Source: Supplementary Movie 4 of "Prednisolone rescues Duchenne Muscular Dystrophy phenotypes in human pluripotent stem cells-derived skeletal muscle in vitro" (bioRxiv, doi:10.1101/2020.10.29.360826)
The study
The authors differentiate human iPSCs into skeletal muscle fibres in culture and compare DMD-mutant lines with matched controls for fibre shape, contraction and calcium handling.

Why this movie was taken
It compares calcium signals during light stimulation in two matched lines. Left, TX1-COR (DMD coding frame restored by CRISPR-Cas9); right, TX1-UNC (uncorrected patient line, point mutation in DMD intron 47). Both express the blue-light-gated channel CheRiff and were imaged after 7 days in differentiation medium with a TGFβ inhibitor. Colour shows fluorescence change of the calcium dye CaSiR-1 (black to red to white, 0 to 25% ΔF/F). 470 nm pulses (20 ms, 0.5 Hz) are aimed at the central region and marked by cyan overlays. Acquired at 50 Hz, played at half speed; clock in seconds. No panel scale given.

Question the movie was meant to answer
How does calcium in each culture behave during repeated light pulses, and do the two lines differ?

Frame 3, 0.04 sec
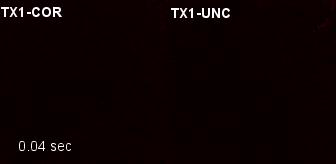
Both cultures are layers of young, multinucleated human myotubes at rest, their cytosolic calcium close to baseline before any light pulse. In skeletal muscle generally, depolarisation fires an action potential, the voltage sensor Cav1.1 opens the ryanodine receptor RyR1, and the sarcoplasmic reticulum releases calcium that drives contraction; SERCA pumps then return it to the store. Here CheRiff replaces the motor nerve: blue light opens this cation channel and depolarises the membrane, and CaSiR-1 reports the resulting calcium rise. One 20 ms pulse every 2 s tests whether fibres release calcium each time, how far the response reaches beyond the illuminated centre, and how fully they clear it between pulses.

The lines differ in dystrophin, which links cortical actin to the membrane's dystroglycan complex. In other work, its loss weakens the membrane and disturbs calcium entry and storage, so uncorrected fibres might respond or recover differently.

Neither line shows a transient now: CaSiR-1 is near zero ΔF/F almost everywhere, with only a trace at the outer edge of the TX1-UNC field, possibly weak spontaneous activity or noise. Because ΔF/F subtracts each culture's own baseline, this matching quiet cannot tell us whether resting calcium is equal, or where individual fibres lie.

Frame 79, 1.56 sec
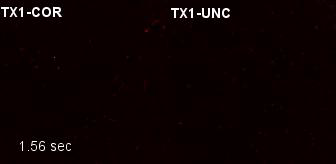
Both cultures are still at rest: no fibre-wide calcium transient appears in either line during these 1.5 s, and no light pulse is marked. This serves as the unstimulated baseline. Neither line is firing repeated, synchronous calcium releases on its own, so a broad rise after a pulse could be credited to CheRiff.

The small change is in TX1-COR, where sparse faint specks appear from about 0.8 s and some persist, with a weak patch near its border with TX1-UNC by 1.56 s. TX1-UNC shows only fainter, scattered points. The specks do not spread along fibres, as a release driven by an action potential would be expected to. They probably reflect slight myotube movement, which creates false ΔF/F at bright edges, or noise; small local releases from the sarcoplasmic reticulum are possible but unproven. The earlier trace at the TX1-UNC edge has faded without spreading, so it gives little support for spontaneous activity or a difference between lines.

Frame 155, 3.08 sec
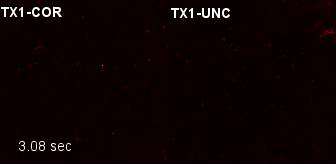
Both cultures remain essentially at rest, with no fibre-wide calcium transient and no marked light pulse, so CheRiff-driven release has still not been tested. The exception is a small group of TX1-UNC fibres, or part of one fibre, at the outer edge of the field. There CaSiR-1 rises between about 2.1 and 2.3 s to a low level, then holds near that level through 3.08 s without spreading.

A release triggered by an action potential would be expected to rise sharply, run along the fibre and then decay as SERCA refills the store. This weak, local plateau fits better with a slow spontaneous calcium rise or a slight shift of the fibre, and ΔF/F alone cannot separate them. The signal's return near the site of the earlier trace makes local spontaneous activity somewhat more plausible than I suggested.

In TX1-COR, the weak patch near the border fades while other isolated specks appear. One small uncorrected area is not enough to claim a difference between lines.

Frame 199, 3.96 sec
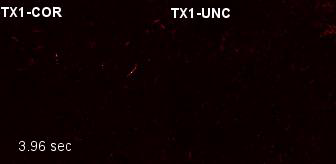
Both cultures still lack a fibre-wide calcium transient, and no light pulse is marked, but small local signals now appear in both lines. In TX1-COR, a short, narrow segment, probably part of one thin myotube or a mononucleated cell, brightens in CaSiR-1 between about 3.4 and 3.5 s. It lengthens slightly by 3.66 s, then holds through 3.96 s. Weaker patches emerge by 3.66 s near the TX1-COR border and in part of TX1-UNC, while the TX1-UNC edge fibres stay modestly raised.

The TX1-COR segment could be a confined spontaneous calcium rise, from store release or local entry. Its failure to spread or decay argues against a propagated action potential and twitch. A small lasting shift of a bright, thin cell would look much the same, and the near-coincident onsets would also fit a shared disturbance if the cultures were recorded together. With local signals in the corrected line too, the TX1-UNC edge activity is weaker evidence for a dystrophin-related difference.

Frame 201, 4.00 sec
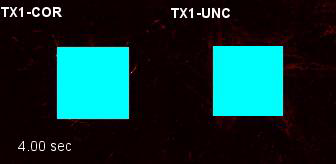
Both cultures receive their first marked light pulse, and calcium begins to rise around the illuminated centre within about one frame. At 3.98 s the visible fibres outside the target have barely changed. By 4.00 s CaSiR-1 brightens weakly along fibre-like streaks bordering it. In TX1-UNC these surround much of the target, and one runs well outward toward the edge of the field; in TX1-COR they are fainter and sparser. The overlay hides the directly lit fibres, so only their surroundings can be read.

CheRiff opens within milliseconds, and a muscle action potential can cross a field in tens of milliseconds. The streaks therefore probably mark the start of RyR1 release in fibres depolarised under the light, with excitation travelling along them. Scattered pulse light could add signal, but it would not readily explain the long streak.

The earlier thin TX1-COR segment, just outside the target, does not change. The stronger TX1-UNC onset may reflect faster activation, more CheRiff or different fibre layout; one rising phase cannot separate these.

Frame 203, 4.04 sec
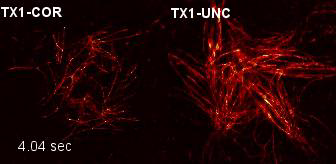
Both lines answer the first pulse with a fast calcium transient, and it keeps climbing after the light mark disappears. That argues against scattered pulse light and supports the earlier reading of CheRiff depolarisation triggering store release through RyR1. In TX1-UNC, CaSiR-1 already outlines dense bundles of long myotubes by 4.02 s and rises further by 4.04 s. Many fibres light along their length well outside the target, some to the field edge, as expected if action potentials carry excitation beyond the lit membrane.

TX1-COR myotubes rise later and less: faint at 4.02 s, they form a clear but sparse network by 4.04 s. Some extend past the target, so corrected fibres probably conduct too, while a patch near the centre stays dark, either lacking fibres or not responding.

The stronger uncorrected response could reflect greater release, but also more CheRiff, more or thicker fibres, or less background diluting ΔF/F. The brightest specks may include fibre movement as contraction begins. Peak and clearance are still to come.

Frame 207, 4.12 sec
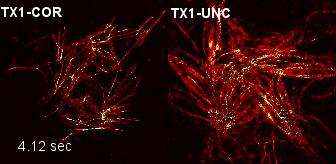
Both cultures are still on the rising phase of the first calcium transient about 0.12 s after the pulse, and contraction is probably now under way. TX1-COR is catching up: its myotubes brighten steadily, and a long fibre reaching toward the TX1-UNC border, barely visible at 4.04 s, is lit along its length by 4.08 s, with a neighbour joining by 4.12 s. In TX1-UNC the main bundles gain less, but thin outlying fibres appear. These late fibres may conduct slowly, reach threshold later or simply release less calcium.

In TX1-UNC, intense speckle grows where fibres converge, while the smoother signal along outer fibres changes little. Calcium should not rise in isolated points like this, so the speckle probably marks myotubes shortening and shifting against their baseline image. Bright fibre edges in TX1-COR may also include movement, so peak ΔF/F is an unsafe comparison. Neither line shows clear SERCA-driven clearance yet, and the central TX1-COR gap stays dark.

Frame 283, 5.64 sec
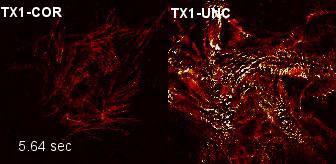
TX1-COR myotubes reach their calcium peak at about 4.3 s, then clear it and appear to relax, whereas the TX1-UNC layer does not return to its resting state. TX1-COR CaSiR-1 declines smoothly, probably as SERCA refills the store, though dye buffering may slow the apparent decay. Clearance is uneven: isolated fibres outside the target lose most of their rise by 5.64 s, while the crowded centre still holds about half of its own. Overlapping fibres or small residual shifts may add to that central signal. Speckle in its upper centre, seen at 4.4 s, also fades, as expected if fibres shorten and then slide back.

In TX1-UNC, the smoother signal inside the target peaks by about 4.1 s and then loses roughly 40% of its rise, so these fibres clear some calcium too; smooth signal farther out falls much less. Speckle spreads by 4.4 s and persists, with dark gaps between bright points, so fibres have probably shifted and stayed shifted. Sustained calcium and slow relaxation could hold them there, but so could slipping or poor adhesion of a strongly contracting layer. The persistent brightness is therefore not simply uncleared calcium, and dystrophin loss is not yet shown to be its cause.

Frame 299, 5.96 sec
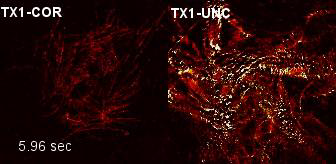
Both cultures are late in the first transient, and no second pulse has arrived, though at 0.5 Hz it is due at about 6.0 s. TX1-COR myotubes continue to dim gently. Isolated outer fibres are down to roughly 10 to 20% of their rise, but the crowded central network still holds about 40% almost 2 s after the light. SERCA uptake is probably slow in these young fibres, dye kinetics may stretch the decay, and overlapping fibres or a small lasting shift may raise the centre. The network as a whole will therefore meet the next pulse well above baseline.

In TX1-UNC, the smoother CaSiR-1 signal also slips slightly in places, so some clearance probably continues there too. The bright speckle keeps most of its pattern over these 0.3 s, so the layer is at most creeping in its shifted position rather than twitching repeatedly or sliding back quickly. This cannot separate maintained tension from slippage or lost adhesion, so the residual signal remains poor evidence for failed calcium clearance.

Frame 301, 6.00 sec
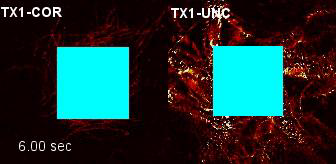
Both cultures receive their second light pulse 2 s after the first, as expected at 0.5 Hz, and neither line shows a strong new calcium rise by 6.00 s. Outside the hidden target, TX1-COR fibres stay at their residual level, and the TX1-UNC bundles and speckle look essentially the same as before the pulse.

At this point after the first pulse, TX1-UNC fibres already had weak streaks beside the target. The same fibres brighten again by 6.00 s, but by only about a quarter as much, hard to see on top of the signal they still carry. The response may therefore start on time but smaller, for instance if CheRiff is partly desensitised, membrane sodium channels have not fully recovered or the store is incompletely refilled. Displacement from the baseline image also distorts the size of any rise here. In TX1-COR the first onset was faint at this stage too, so the lack of a rise says little.

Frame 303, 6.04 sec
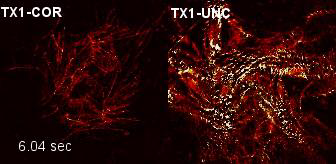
Both layers respond again after the second pulse. In TX1-COR, CaSiR-1 starts to rise across the central network by 6.02 s and strengthens by 6.04 s, after the light mark has gone. This timing resembles the first response, so two seconds gave CheRiff, membrane excitability and the calcium store enough recovery for another release. A thin fibre running well outside the target also brightens by 6.04 s, supporting conduction beyond the lit membrane. Fine bright points emerging along the central fibres probably mark the start of shortening, while the gap near the centre stays dark.

TX1-UNC signal steps up in the same two frames, inside the target and in bundles around it. In the target the step is about a fifth of what it was at this stage of the first pulse, against roughly half for TX1-COR, and it starts from a much higher level, so it is easy to overlook. The onset locked to the light means that the layer still responds. Part of the step is probably new calcium release and part may be renewed shortening of already displaced fibres, which the persistent speckle makes hard to separate.

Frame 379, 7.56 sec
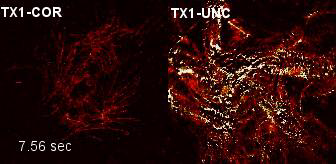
TX1-COR myotubes complete a second cycle of calcium release and clearance. CaSiR-1 peaks at about 6.2 s, at some 85% of the first peak, with bright points along fibre edges and where fibres converge. It then declines smoothly to 7.56 s, and the bright points fade with it, so the fibres probably shorten and slide back as SERCA refills the store. The thin fibre outside the target returns almost to baseline. Not every fibre follows: the long fibre reaching toward the TX1-UNC border, which fired after the first pulse, stays silent, while a neighbour beside it fires at about 6.14 s, roughly 0.05 s later after the light than before. The silent fibre was probably not brought to threshold, or excitation failed on the way to it.

TX1-UNC also completes a cycle, smaller and less complete. Signal rises until about 6.2 to 6.4 s and then partly falls; in smooth areas the rise is about a quarter of the first, which fits a weaker calcium release. The speckle increases with the pulse and does not recede, and its pattern keeps changing slowly, so the layer probably shortens a little more and continues to creep through sustained tension, slippage or detachment.

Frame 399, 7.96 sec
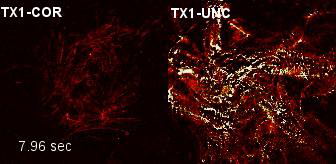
TX1-COR myotubes are late in the decline of their second transient, just before the third pulse due at about 8.0 s. CaSiR-1 dims gradually and fairly evenly across the network through 7.96 s, and no fibre fires on its own. This repeats the late phase after the first pulse, as expected if SERCA is still refilling the store and dye kinetics stretch the decay. The sites where fibres converge stay brightest. Overlapping fibres may hold more residual calcium there, or small shifts from the baseline image may remain after relaxation. The centre will again meet a pulse well above rest, near half of its peak rise, although isolated outer fibres are much closer to baseline.

The TX1-UNC layer changes little over this interval. Its speckle keeps almost the same pattern, with slight local rearrangement, so it is creeping slowly rather than recoiling. The absence of a clear recoil fits either maintained tension or lasting displacement, and it still does not show that calcium clearance has failed.

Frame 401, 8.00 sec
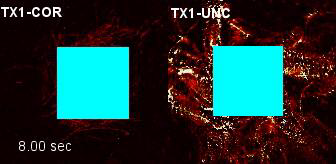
Both cultures receive their third light pulse on the 0.5 Hz schedule, marked at 7.98 and 8.00 s, but no clear new calcium release is visible yet in either line. Outside the hidden target, TX1-COR myotubes stay at the CaSiR-1 level left from the second transient. This repeats the second pulse, when the corrected network began to rise only after the light mark had gone, so the quiet is probably the normal lag while CheRiff current brings fibres to threshold, RyR1 opens and calcium binds the dye. It is not evidence of fatigue.

TX1-UNC bundles and speckle also keep their pattern. The fibres that formed early streaks at the first pulse brighten by no more than a small fraction of that amount, hardly beyond frame-to-frame variation. After the second pulse this layer still went on to rise once the mark ended, so a quiet mark does not mean that it has stopped responding; a smaller release would look the same at this moment.

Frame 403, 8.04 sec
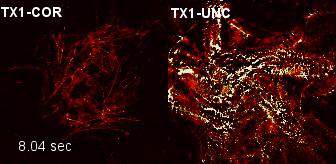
Both layers respond to the third pulse. In TX1-COR, CaSiR-1 is already rising across the central network at 8.02 s and stronger by 8.04 s, confirming that the quiet during the light mark was normal activation lag rather than fatigue. With onset again within about one frame of the mark's end, CheRiff, membrane excitability and the calcium store evidently recover enough in each 2 s interval to support release. In other channelrhodopsin-expressing myotubes, 20 ms flashes evoke action potentials locked to each flash (PMC4650824). A thin fibre well outside the target lights along its length by 8.04 s, again as expected if an action potential runs beyond the lit membrane. Fine bright points multiply along central fibres, probably as shortening begins, and the central gap stays dark.

TX1-UNC signal also steps up at 8.02 and 8.04 s, in the target and in surrounding bundles, by about a fifth of its first step. It is faint to the eye because the layer is already bright and displaced. A third onset locked to the light shows that the uncorrected fibres remain responsive, though new calcium and renewed shortening cannot be fully separated.

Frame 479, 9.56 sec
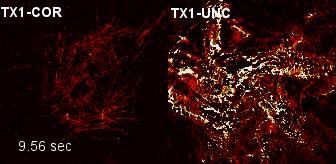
TX1-COR myotubes complete a third cycle of calcium release and clearance, with little sign of fatigue: the peak at about 8.2 s nearly matches the second. The bright points along fibre edges and convergence sites fade by about 9.06 s together with the smoother signal, as expected if fibres shorten, then slide back while SERCA refills the store. The long fibre reaching toward the TX1-UNC border fires again after missing the second pulse. It lights at about 8.16 to 8.18 s, roughly 0.1 s later after the light than in the first cycle, peaks near 8.4 s and remains visible at 9.56 s, when the thin fibre on the opposite side has almost faded. Its neighbour also fires later than before. This suggests slower conduction or a slower rise to threshold toward the border, with the longer rest after a missed pulse perhaps allowing the long fibre to recover.

TX1-UNC again rises and partly falls: smooth areas gain about a fifth of their first rise and lose most of that gain by 9.56 s, which fits a weak calcium transient. Speckle steps up with the pulse and stays, while dark gaps widen, so the layer probably also shifts further.

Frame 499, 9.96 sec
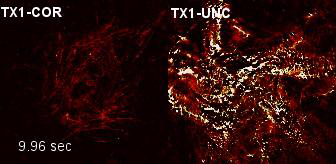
TX1-COR myotubes are late in the decline of their third transient, just before the fourth pulse due at about 10.0 s. CaSiR-1 dims gradually across the network. The long fibre reaching toward the TX1-UNC border dims only a little from 9.56 s and still holds about a quarter of its rise at 9.96 s. It peaked about 0.2 s after the centre, so part of this excess may simply be its later start. Fibre convergence sites again keep much of the residue. No fibre fires between pulses, and the central residue, though near half of the peak, is the same before each pulse, so clearance keeps pace with release at 0.5 Hz.

The TX1-UNC layer holds nearly the same pattern of speckle and gaps over this interval, with no recoil or spontaneous transient. It has crept well away from its pattern before the second pulse and is still changing slowly. That does not distinguish maintained tension from slippage or detachment, or reveal its true calcium level.

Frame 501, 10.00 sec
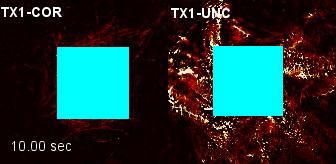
Both cultures receive their fourth light pulse on schedule, marked at 9.98 and 10.00 s, and neither shows a clear new calcium release yet. Outside the hidden target, TX1-COR myotubes stay at the CaSiR-1 residue of the third transient. The corrected network was equally quiet during the second and third marks and then rose within about a frame of their end, so this is probably the same activation lag. The mark spans two 20 ms frames although the pulse lasts only 20 ms, so the lag is known to no better than about one frame.

TX1-UNC bundles and speckle also hold their pattern. The fibres that formed early streaks at the first pulse brighten by 10.00 s by only about a fifth of that first amount, as small as at the preceding pulses. A reduced early response that repeats fits a smaller release after the first contraction, but because this layer rose once the earlier marks ended, it does not show loss of excitability.

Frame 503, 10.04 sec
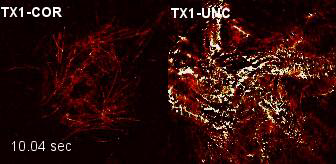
Both layers respond to the fourth pulse. In TX1-COR, CaSiR-1 is already rising across the central network at 10.02 s and stronger by 10.04 s, so the quiet during the mark was again activation lag. The thin fibre well outside the target is barely visible at 10.02 s but lit along its length by 10.04 s. This one-frame delay behind the centre fits an action potential running outward, though a slower rise to threshold is possible. The fibres reaching toward the TX1-UNC border show no new rise yet, only leftover signal from the third transient. Bright points grow along central fibres, probably as shortening begins.

TX1-UNC keeps its speckle pattern, but its signal again steps up at 10.02 and 10.04 s in the target and in several outer bundles. The step is about a sixth of the first one and slightly smaller than at the second and third pulses. It fits a weaker, light-locked calcium release, probably mixed with further slight shortening, so the uncorrected layer has not stopped responding.

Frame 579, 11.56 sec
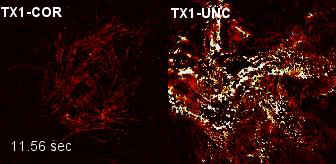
TX1-COR myotubes complete a fourth cycle of calcium release and clearance, peaking at about 10.2 s without obvious fatigue in the centre. Most bright points along fibre edges and convergence sites fade by about 11.06 s. The smoother signal outlasts them and declines to 11.56 s, so fibres probably relax mechanically before SERCA has cleared the last calcium. The long fibre reaching toward the TX1-UNC border misses this pulse, as it missed the second, so it has answered only every other pulse. Its neighbour does fire, but only at about 10.2 s, its longest delay so far: the lag has grown by roughly 0.1 s since the first pulse. Excitation toward this border therefore seems to be becoming less secure, perhaps through incomplete sodium-channel recovery or weaker CheRiff drive.

In TX1-UNC, signal peaks at about 10.2 to 10.4 s and then the smoother signal in several bundles dims and dark gaps deepen, while the speckle stays. A rise locked to the pulse followed by partial decline makes a weak calcium transient likely, smaller again than the previous one, though continuing creep could add to the dimming.

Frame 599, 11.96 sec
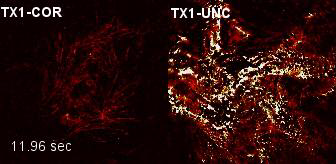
TX1-COR myotubes are late in the decline of their fourth transient, just before the fifth pulse due at about 12.0 s. CaSiR-1 dims slightly across the network, and fibre convergence sites again keep much of the residue. No fibre fires on its own, and the residue, still near half of the peak rise in the centre, shows no build-up after four cycles. SERCA uptake therefore probably continues to balance each release at this pulse rate, although slow dye kinetics may contribute to the decay.

The TX1-UNC layer barely changes: speckle and dark gaps keep their pattern, and the smoother signal slips only slightly. The dimming seen after 10.30 s has therefore largely levelled off, which fits the end of a weak calcium transient above a displaced, still slowly creeping layer. The layer shows no recoil toward its original position.

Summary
In these human myotubes, CheRiff depolarises the membrane under blue light. RyR1 then probably releases stored calcium, the fibres contract and SERCA takes the calcium back up. CaSiR-1 reports only the calcium, so the other steps are inferred.

Both layers were nearly quiet until about 4.0 s, apart from small local signals. The first pulse raised calcium in both, and fibres lit well beyond the target, which suggests propagated action potentials. TX1-UNC responded sooner, more strongly and more widely.

TX1-COR then released calcium after each pulse (about 4, 6, 8 and 10 s). Its second to fourth peaks reached about 85% of the first. Isolated fibres cleared most of each rise, while the crowded centre kept 40 to 50%, with no build-up by 11.96 s. Speckle that came and went suggests its fibres shortened and relaxed.

TX1-UNC developed dense speckle by 4.4 s, which lasted and stepped up with later pulses, so its fibres probably shifted, crept and did not return. On top of this, its signal still rose after every pulse and then partly fell.

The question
The movie answers partly. Both cultures follow the pulses. TX1-COR gives regular cycles, starting by 4.02, 6.02, 8.02 and 10.02 s, with steady peaks. TX1-UNC has the earlier and larger first transient: at 4.04 s its rise in the target is about three times that of TX1-COR. Its later light-locked rises, at the same times, are much smaller: in smooth areas about a quarter, a fifth and an eighth of its first, over a signal that never returns to rest.

The stronger first response fits the calcium hyperexcitability that the authors report in uncorrected fibres. CheRiff level or fibre density could also explain it, and one field per line cannot exclude this. After about 4.1 s movement corrupts TX1-UNC ΔF/F, so failed clearance is unproven and the size of later releases is uncertain.

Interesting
1. The TX1-UNC layer does not recoil after its first contraction. Fibres could be held by sustained tension, or could have slipped, torn or detached. I am fairly sure of the displacement, but not its cause. In the paper's repeat (Supplementary Movie 5, another dye and widefield light), lasting speckle is in the corrected layer while uncorrected fibres cycle clearly, so it may reflect a culture's attachment rather than dystrophin loss. Raw or brightfield imaging with a membrane-damage dye, and a myosin inhibitor such as blebbistatin, would help separate these.

2. TX1-UNC responses shrink after the first pulse while TX1-COR peaks hold steady. Release may be reduced, but displacement also distorts the measure; my confidence is low to moderate. In the authors' repeat, uncorrected fibres keep clear later responses. Ratiometric calcium imaging with contraction blocked, plus voltage imaging, would test it.

3. In TX1-COR, a long fibre reaching toward the TX1-UNC border fires after the first and third pulses but not the second and fourth. A neighbour fires every time, with a lag that grows from about 0.11 to 0.21 s after the light mark begins. Excitation toward this edge seems to become less secure, perhaps because sodium channels or CheRiff recover incompletely in 2 s. I am confident of the pattern, over only four pulses, but not of the cause. Voltage imaging over more pulses and at longer intervals, with tetrodotoxin to block sodium channels, would test it.

